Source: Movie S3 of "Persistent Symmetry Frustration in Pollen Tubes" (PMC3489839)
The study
Mainly theoretical. The authors model the pollen tube, a fast tip-growing plant cell, as a thin-walled cylinder (the shank) capped by a roughly hemispherical dome (the apex). They calculate stress and strain in the wall under constant turgor pressure, with wall mechanical properties that vary along the tube, and consider how cell geometry might bear on growth. Movies S1 and S2 are simulations; this one shows a real cell.

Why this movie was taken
It is offered as an experimental observation to set beside the model. It shows a single elongating pollen tube given 0.1 mM gadolinium (Gd3+), an inhibitor of calcium channels. It is a single greyscale view, apparently label-free transmitted light; no fluorescent marker is mentioned. The file has 29 frames. Plant species, frame interval, scale and the exact moment of Gd3+ addition are not stated, and no clock or scale bar is visible in the first and last frames.

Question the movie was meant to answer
How does an elongating pollen tube respond to Gd3+, and where along the cell does any change occur?

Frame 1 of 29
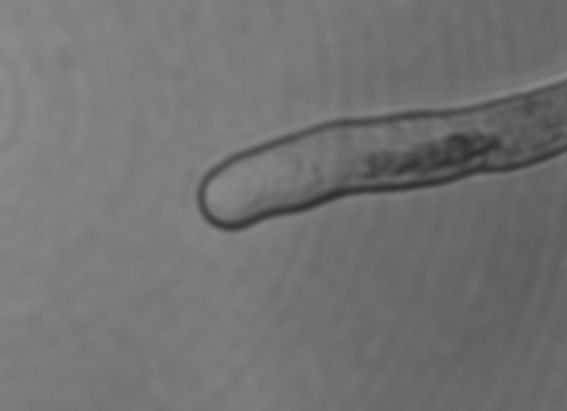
A pollen tube is a single turgid cell that grows only at its tip. In pollen tubes generally, turgor pushes on the whole wall, but the dome yields because vesicles keep delivering soft, methyl-esterified pectin there. On the flanks the pectin is de-esterified and cross-linked by calcium, and the shank gains further support from callose and cellulose. Calcium entering at the apex helps steer actin and secretion, so Gd3+ should disturb the link between wall supply and wall yielding. Gd3+ is not perfectly specific, and it might also bind wall pectin directly.

This cell is intact and probably still pressurised, with a smooth, rounded, unbroken dome. Its apical cytoplasm is clear and fine-textured, as expected where small vesicles gather and larger organelles are kept out, while coarser granules and a dense elongated mass lie back in the shank. The mass could be clustered organelles or the nuclear unit; without a label I can't say which. The tube narrows toward the tip and one flank undulates, so the width of the growing dome has probably varied as this wall was laid down. A single frame cannot show whether the tube is elongating or whether Gd3+ has already acted.

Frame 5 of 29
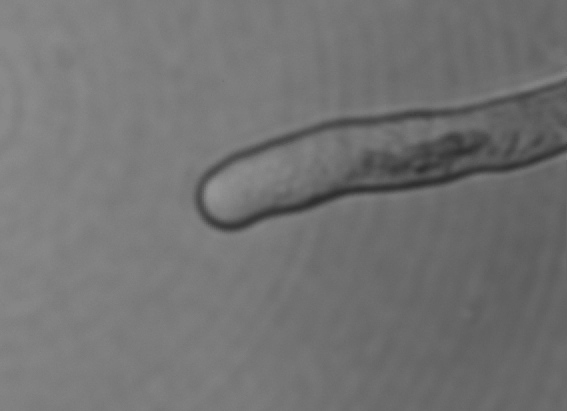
The tube's interior is active while its wall hardly yields. The dense mass in the shank creeps toward the tip by roughly a fifth of a tube width, steadily from frame to frame, while the bends in the flanks stay nearly in place, so the cytoplasm is moving inside the wall. Smaller oblique bodies come into view behind it. In pollen tubes generally, myosin hauls organelles along actin cables, and this movement probably has the same basis. The cell is therefore alive, with at least some of its motor system working.

The dome has advanced by no more than a few percent of a tube width, too little to separate from drift, and its shape is unchanged. Expansion is thus slow or paused, as expected if Gd3+ has uncoupled secretion from wall yielding, but a short frame interval would look the same. The apical cytoplasm looks slightly brighter, which a small focus shift could explain. No swelling or rupture is visible.

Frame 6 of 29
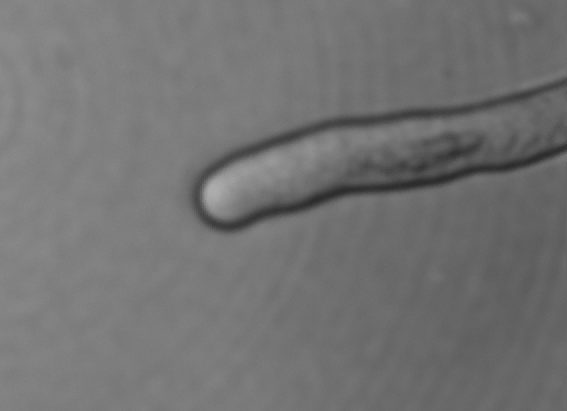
The wall still holds while the cytoplasm keeps creeping forward inside it. The dense shank mass moves tipward again, by roughly a tenth of a tube width or less, and its front looks more drawn out and granular. The flank bends stay in place, so transport, probably actomyosin-driven, continues without measurable elongation. The dome keeps its outline, with no bulge, broadening or leak, which suggests that turgor and wall resistance are still balanced there.

The apical cytoplasm is clearly brighter just inside the dome. Vesicles accumulating because secretion no longer matches wall yielding could alter its refraction, but the cell outline also thickens and the shank mass loses contrast, so a focus change, or a slight vertical shift of the tip, is the simpler reading. The brightening therefore can't yet be taken as a Gd3+ response; a later change in dome shape or width would be stronger evidence.

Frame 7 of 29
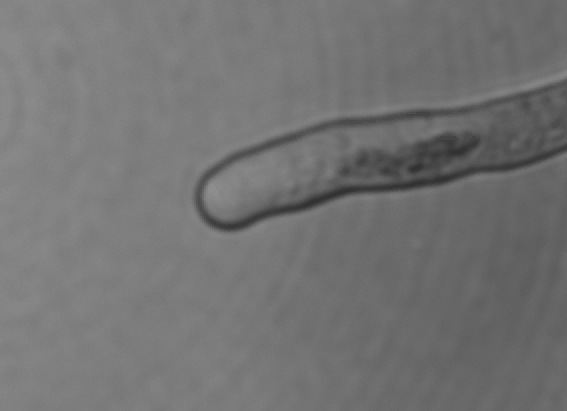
The tip has kept its zoned organisation, and its wall is still not yielding measurably. Fine-textured cytoplasm fills a little more than the first tube width behind the dome. Distinct granules begin only behind it, so larger organelles are still kept out of the apex. In pollen tubes generally, a subapical actin fringe helps turn organelles back while small vesicles pass forward. Its persistence here is a guess, but the zoning gives no sign that Gd3+ has collapsed apical polarity.

The dome and flank bends keep their positions and shape, with no swelling. The rear of the dense shank mass shifts tipward by only about a twentieth of a tube width. Its front looks more extended, but sharper focus may account for that.

The apical brightening noted earlier has largely gone as the cell outline thinned and the granules sharpened, so it was most likely a focus effect and is not evidence for vesicle accumulation.

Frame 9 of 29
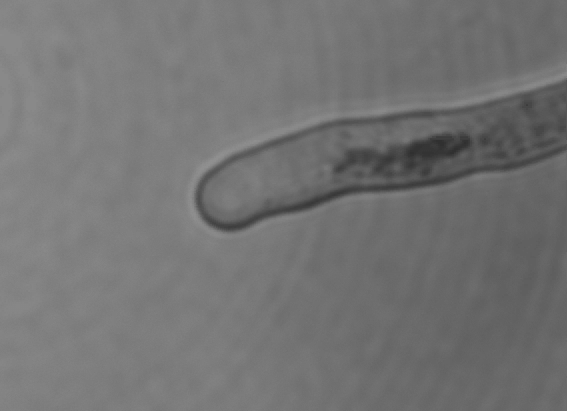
The tube keeps moving its contents without lengthening. The rear of the dense shank mass advances tipward by about a seventh of a tube width and its front by somewhat less, so the mass is shifting and perhaps compacting slightly, while the dome and flank bends hold their positions. Organelle transport, probably along actin, therefore still continues while wall yielding stays too small to measure.

Behind the dome, smaller organelles come and go. One dark granule stands out between the mass and the apex and is then lost, having either streamed away or left the focal plane. The granules scattered there earlier also fade, leaving mostly fine-textured cytoplasm for nearly two tube widths behind the dome. This could mean organelles retreating from the subapex, but the brighter halo around the cell shows that focus has shifted, so I would not call it a Gd3+ effect. The faint round patch inside the dome is equally ambiguous. The wall shows no swelling or rupture.

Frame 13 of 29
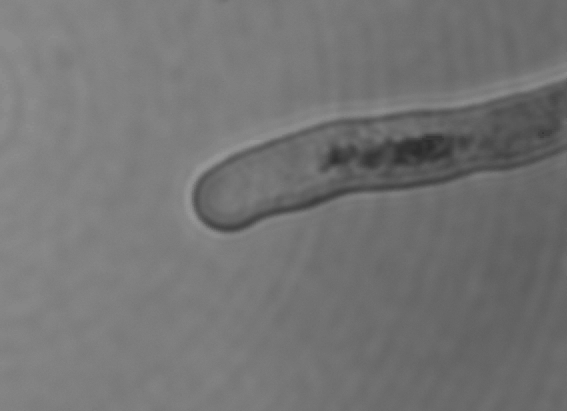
The tube is extending slowly at its apex, while its cytoplasm moves toward the tip several times faster than the wall yields. The dome edge has advanced by about a twentieth of a tube width or slightly less, in small steps that all build in the same direction, while the flank bends stay in place. My earlier "without lengthening" was therefore too firm. Focus is an unlikely cause, because the shank outline does not widen over the same frames. The extension is confined to the apex, as tip growth requires, and the dome is neither broader nor swollen.

The dense shank mass moves roughly a fifth of a tube width tipward, narrowing the gap to the dome. Its front gathers into a distinct dark clump, while paler gaps separate other parts, so this is probably a group of organelles being rearranged as it is carried, likely by actomyosin. The apex remains free of large granules, so its polarity still appears intact, with no clear Gd3+ effect.

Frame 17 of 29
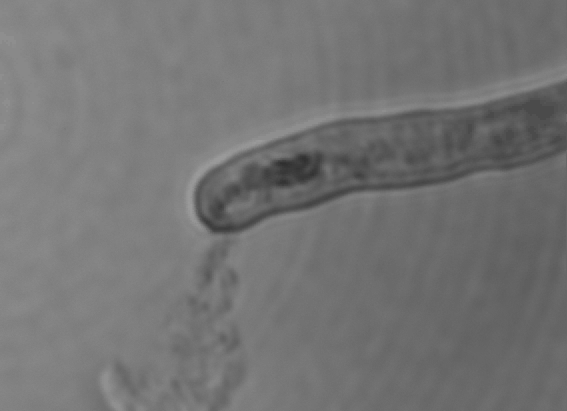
The pollen tube has burst beside its tip, and turgor is now driving cytoplasm out through a local breach. Up to frame 16 the tube was still extending, a little faster than before: the dome advanced by about another twentieth of a tube width and did so unevenly, most on the side that then failed and least on the opposite shoulder. This slight lopsided bulging suggests that the wall was already yielding more on that side. The shank mass kept creeping tipward by at least an eighth of a tube width, with the apex still clear.

By frame 17 a granular jet leaves the dome about 50 to 70 degrees from its pole, close to where it curves into the flank, where the outline is now flattened with a sharp corner. Within the same interval the dome recoils by about 0.06 tube widths, undoing much of its recent advance, and the shank narrows by 1 to 2 percent. A wall stretched elastically by turgor would shrink in this way when pressure drops, although recoil from the jet could add to the dome's shift.

Inside, the dense mass has jumped nearly two tube widths tipward, and granules fill the formerly clear apex. This is probably pressure-driven bulk flow rather than the earlier transport, and it destroys the apical zoning. The shank shows no rupture.

Gd3+ may have upset calcium-dependent secretion or pectin cross-linking, leaving the apical wall too weak for its load, but without an untreated tube spontaneous or osmotic bursting remains possible.

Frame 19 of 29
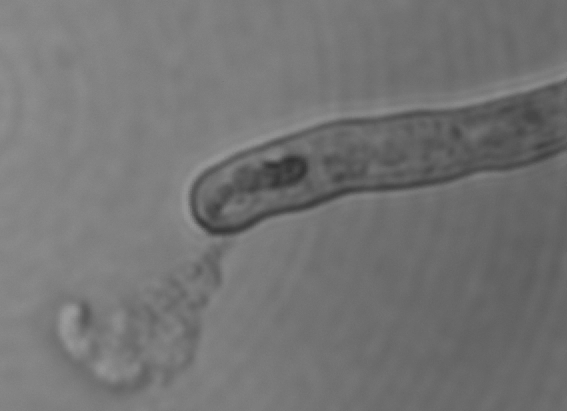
The burst tube is discharging far more slowly, and its wall is being stretched again. The dense mass, which jumped nearly two tube widths when the wall failed, now moves between a tenth and a fifth of a tube width tipward, more in the first step than the second. Granules along the shank follow it at a similar, slowing pace. The fast phase of the discharge was therefore over within about one interval, and the mass or trailing cytoplasm might now be partly blocking the breach.

The dome moves forward by about 0.07 tube widths and is back at or just beyond its position before the burst, while the shank regains most of the width it lost. Pressure inside has probably risen again, at least partly, as outflow became restricted and water re-entered; release of the jet's sideways thrust could explain some of the dome's return. The sharp corner beside the breach persists.

Outside, the expelled cytoplasm stays together as a granular plume joined to the breach by a narrow neck. It swings by roughly 15 to 20 degrees away from the shank and its far end comes into view, suggesting drift in the medium rather than forceful jetting. The smooth, refractile curved body there may be membrane or gelled cytoplasm. No resealing can be seen directly.

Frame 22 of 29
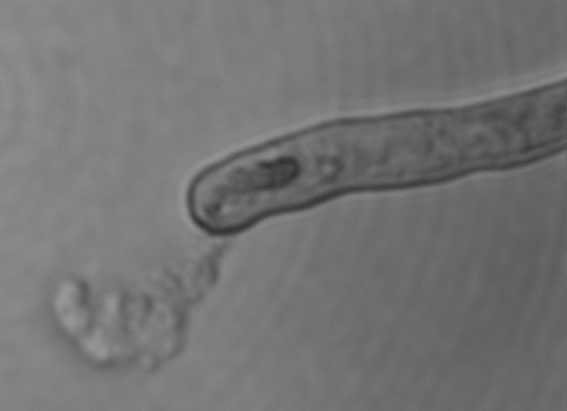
The burst tube still behaves as a partly pressurised cell, with a slow tipward flow inside and a dome that keeps edging forward. The dome advances by about a further 0.04 tube widths and becomes slightly broader, while the flank bends stay nearly in place, so it has now passed the position it held before the burst. Some turgor has probably persisted or recovered behind an obstructed breach, although passive wall relaxation or a change in tip tilt could contribute.

The dense mass moves less than a tenth of a tube width toward the dome's former position, much of it in step with the dome itself. Granules farther back in the shank move about a fifth of a width, so trailing cytoplasm is packing up behind the mass. A round body with a pale centre becomes distinct behind the mass and then moves only slowly. It could be a small vacuole or vesicle, though a focus change could also reveal it.

Outside, the plume swings and shortens, mostly in the first step, then nearly stops. It does not visibly enlarge, so little new material is leaving, and its persistent granular body and thin neck suggest gelled cytoplasm bound with membrane rather than freely dispersing fluid. The breach itself is not resolved, so plugging remains a guess, and nothing shows active repair.

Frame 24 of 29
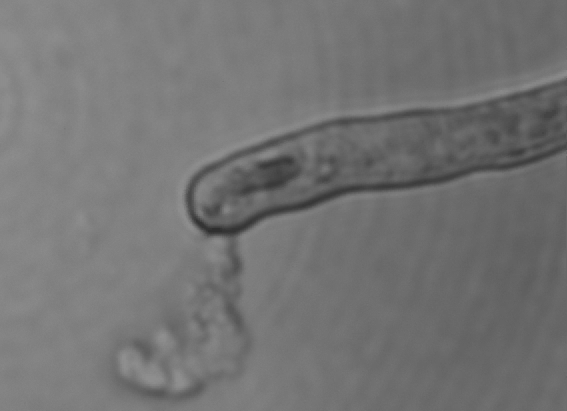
Slow tipward flow continues inside the burst tube. Granules deep in the shank move about 0.15 tube widths toward the tip, while those just behind the mass move only a few hundredths and the mass itself barely more than the dome. Cytoplasm is therefore still arriving from behind and piling up against a nearly stationary front. This could be residual pressure-driven flow or surviving organelle transport; without tracers I cannot separate them. The mass pales while shank granules sharpen, which fits a focus change better than a change in their contents.

The dome creeps forward by another 0.015 tube widths or so and looks marginally broader, a smaller step than before. This still fits a wall carrying some pressure, but the shift is close to what focus could produce.

Outside, the expelled cytoplasm swings back toward the shank about its attachment by roughly 30 degrees, mostly in the second step, carrying its far end more than a tube width. It keeps nearly the same length, so it turns as a cohesive body, probably pushed by currents in the medium rather than by fresh discharge. The near-stop in my last note was therefore only a pause.

The neck's base is clearer and looks wider, placing the breach more firmly where the dome meets the flank, although turning could expose its broader side. Nothing shows resealing directly.

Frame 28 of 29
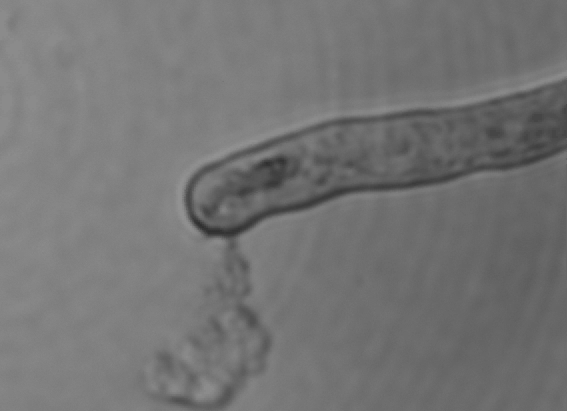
The burst tube is slowing down but is not yet still. Granules deep in the shank move about a fifth of a tube width tipward over these four frames, less in each successive frame, and those nearer the mass about half as far or less. The dense mass itself moves only about 0.04 widths. The flow is therefore running down against an obstructed tip, whether it is driven by residual pressure or by surviving organelle motors. The mass now resolves into dark grains as shank granules sharpen, which focus could explain.

The dome advances by only 0.01 to 0.02 tube widths and its curvature continues to flatten slightly, so it is a little blunter than before. Its steady form, with no collapse or renewed jet, fits a wall that still holds some pressure, although a stiff wall could also stand without it.

Outside, the expelled cytoplasm pivots slowly and steadily by roughly 10 to 15 degrees about its attachment, in the direction of the shank, without clearly lengthening. It still behaves as a cohesive gel, probably nudged by the medium. Its bright lobes give way to granular texture, more likely through focus or turning than dispersal.

The neck's base looks narrow again, so the widening I noted earlier was probably a matter of viewing angle or focus. The breach stays local; resealing cannot be judged.

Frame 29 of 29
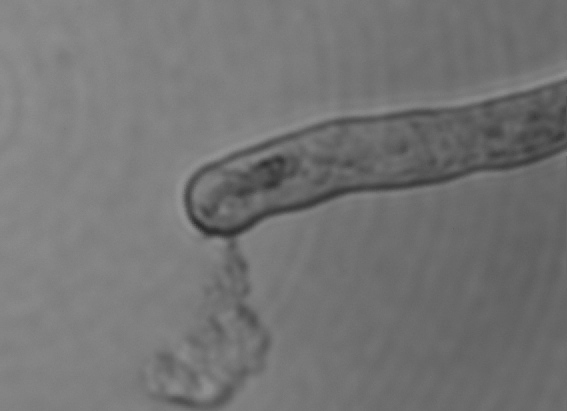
The burst tube is close to rest, with a faint tipward drift still running inside it. Granules deep in the shank move about 0.03 to 0.05 tube widths in this step, more along one flank than the other, continuing the slowing flow of the preceding frames. The dense mass and the dome move by 0.02 widths or less, too little to read from one step. Outside, the expelled cytoplasm has nearly stopped pivoting and remains attached as a cohesive body.

Over the whole movie, the tube grew slowly at its apex, failed suddenly where the dome meets the flank, recoiled, and then extended again. The dome now lies about 0.19 tube widths ahead of its first position, with roughly 0.08 of this gained beyond its place just before the burst, and it has become blunter. The shank narrowed only slightly at the burst and recovered. The failure thus did not abolish apical yielding, which suggests that some turgor remained or returned behind a blocked breach; tilt or passive relaxation is not excluded.

This fits a weaker apical wall, as expected from soft, newly delivered pectin there. Gd3+ may have weakened it further by disturbing calcium-dependent secretion or pectin cross-linking, but this single cell, without an untreated control or a known time of addition, cannot show that it did.

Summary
A pollen tube grows by balancing turgor against a wall that, as other work shows, is kept soft at the apex by secreted pectin and is stiffer along the shank. Calcium helps coordinate secretion and wall strength.

From frames 1 to 16, this cell kept a rounded dome and a clear apex free of large organelles. A dense shank mass crept tipward, probably along actin, while the dome advanced slowly by about 0.11 tube widths. In the last frames before failure it advanced fastest on the side that then burst.

Between frames 16 and 17, the wall failed on one side of the dome. Turgor drove out cytoplasm and carried the mass nearly two tube widths forward, destroying the apical zoning. The dome recoiled by about 0.06 widths and the shank narrowed by 1 to 2 percent, as expected when an elastic wall is unloaded. By frame 19 discharge had slowed sharply and both had largely recovered. Through frame 29 the dome kept creeping forward and became blunter, and shank granules kept moving tipward at a falling pace. Some turgor therefore probably remained or returned behind an obstructed breach. The expelled cytoplasm swung as one attached body. Resealing was not seen directly. Only frame numbers are available, so real rates are unknown.

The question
The movie answers this partly. It clearly shows what happened and where: the tube elongated slowly at its apex, bulged slightly to one side, then burst locally near the junction of dome and flank, about 50 to 70 degrees from the pole. The shank did not rupture, and its width changed only slightly and briefly. Apical extension resumed after the burst.

This site matches the study's simulations, Movies S1 and S2, in which radial strain peaks in a ring near the dome-shank junction. Related modelling work also states that pollen tubes almost always rupture at this transition zone, but it cites this same movie, so it is not independent evidence (PMC3833986). The movie does not show that Gd3+ caused the burst. The time of addition is unknown, there is no untreated tube, and only one cell is seen. Nor can it separate a weakened wall from raised turgor or osmotic shock.

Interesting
1. The breach lies off the pole and follows a small lopsided bulge on the same side. Wall strength may be lowest, or local strain highest, in a ring beside the pole. I am fairly confident of the position, less of the bulge, and not of the cause. Mapping burst sites in many treated and control tubes, with pectin labelling and faster imaging, would test this.

2. The dome lies about 0.19 tube widths farther forward at frame 29 than at frame 1, while the bends in the middle of the shank barely move. Somewhat over half of this came before the burst; after the recoil the dome regained its place and gained about 0.08 widths more. A plugged breach with partly restored turgor would explain this, but slow wall relaxation, tilt or focus could contribute. I am confident of the recoil and return, moderately so of the further advance, and not of the cause. A pressure probe, or plasmolysis after the burst, with beads on the wall tracked in three dimensions, would test it.

3. The expelled cytoplasm stays cohesive and attached, the dense mass stays inside, and cytoplasm packs up behind it. Calcium entry may have gelled the cytoplasm and helped obstruct the breach. I am confident of the cohesion but not of the mechanism. Bursting tubes in calcium-buffered medium, with membrane, actin and DNA dyes, would test it and show whether the mass contains nuclei.

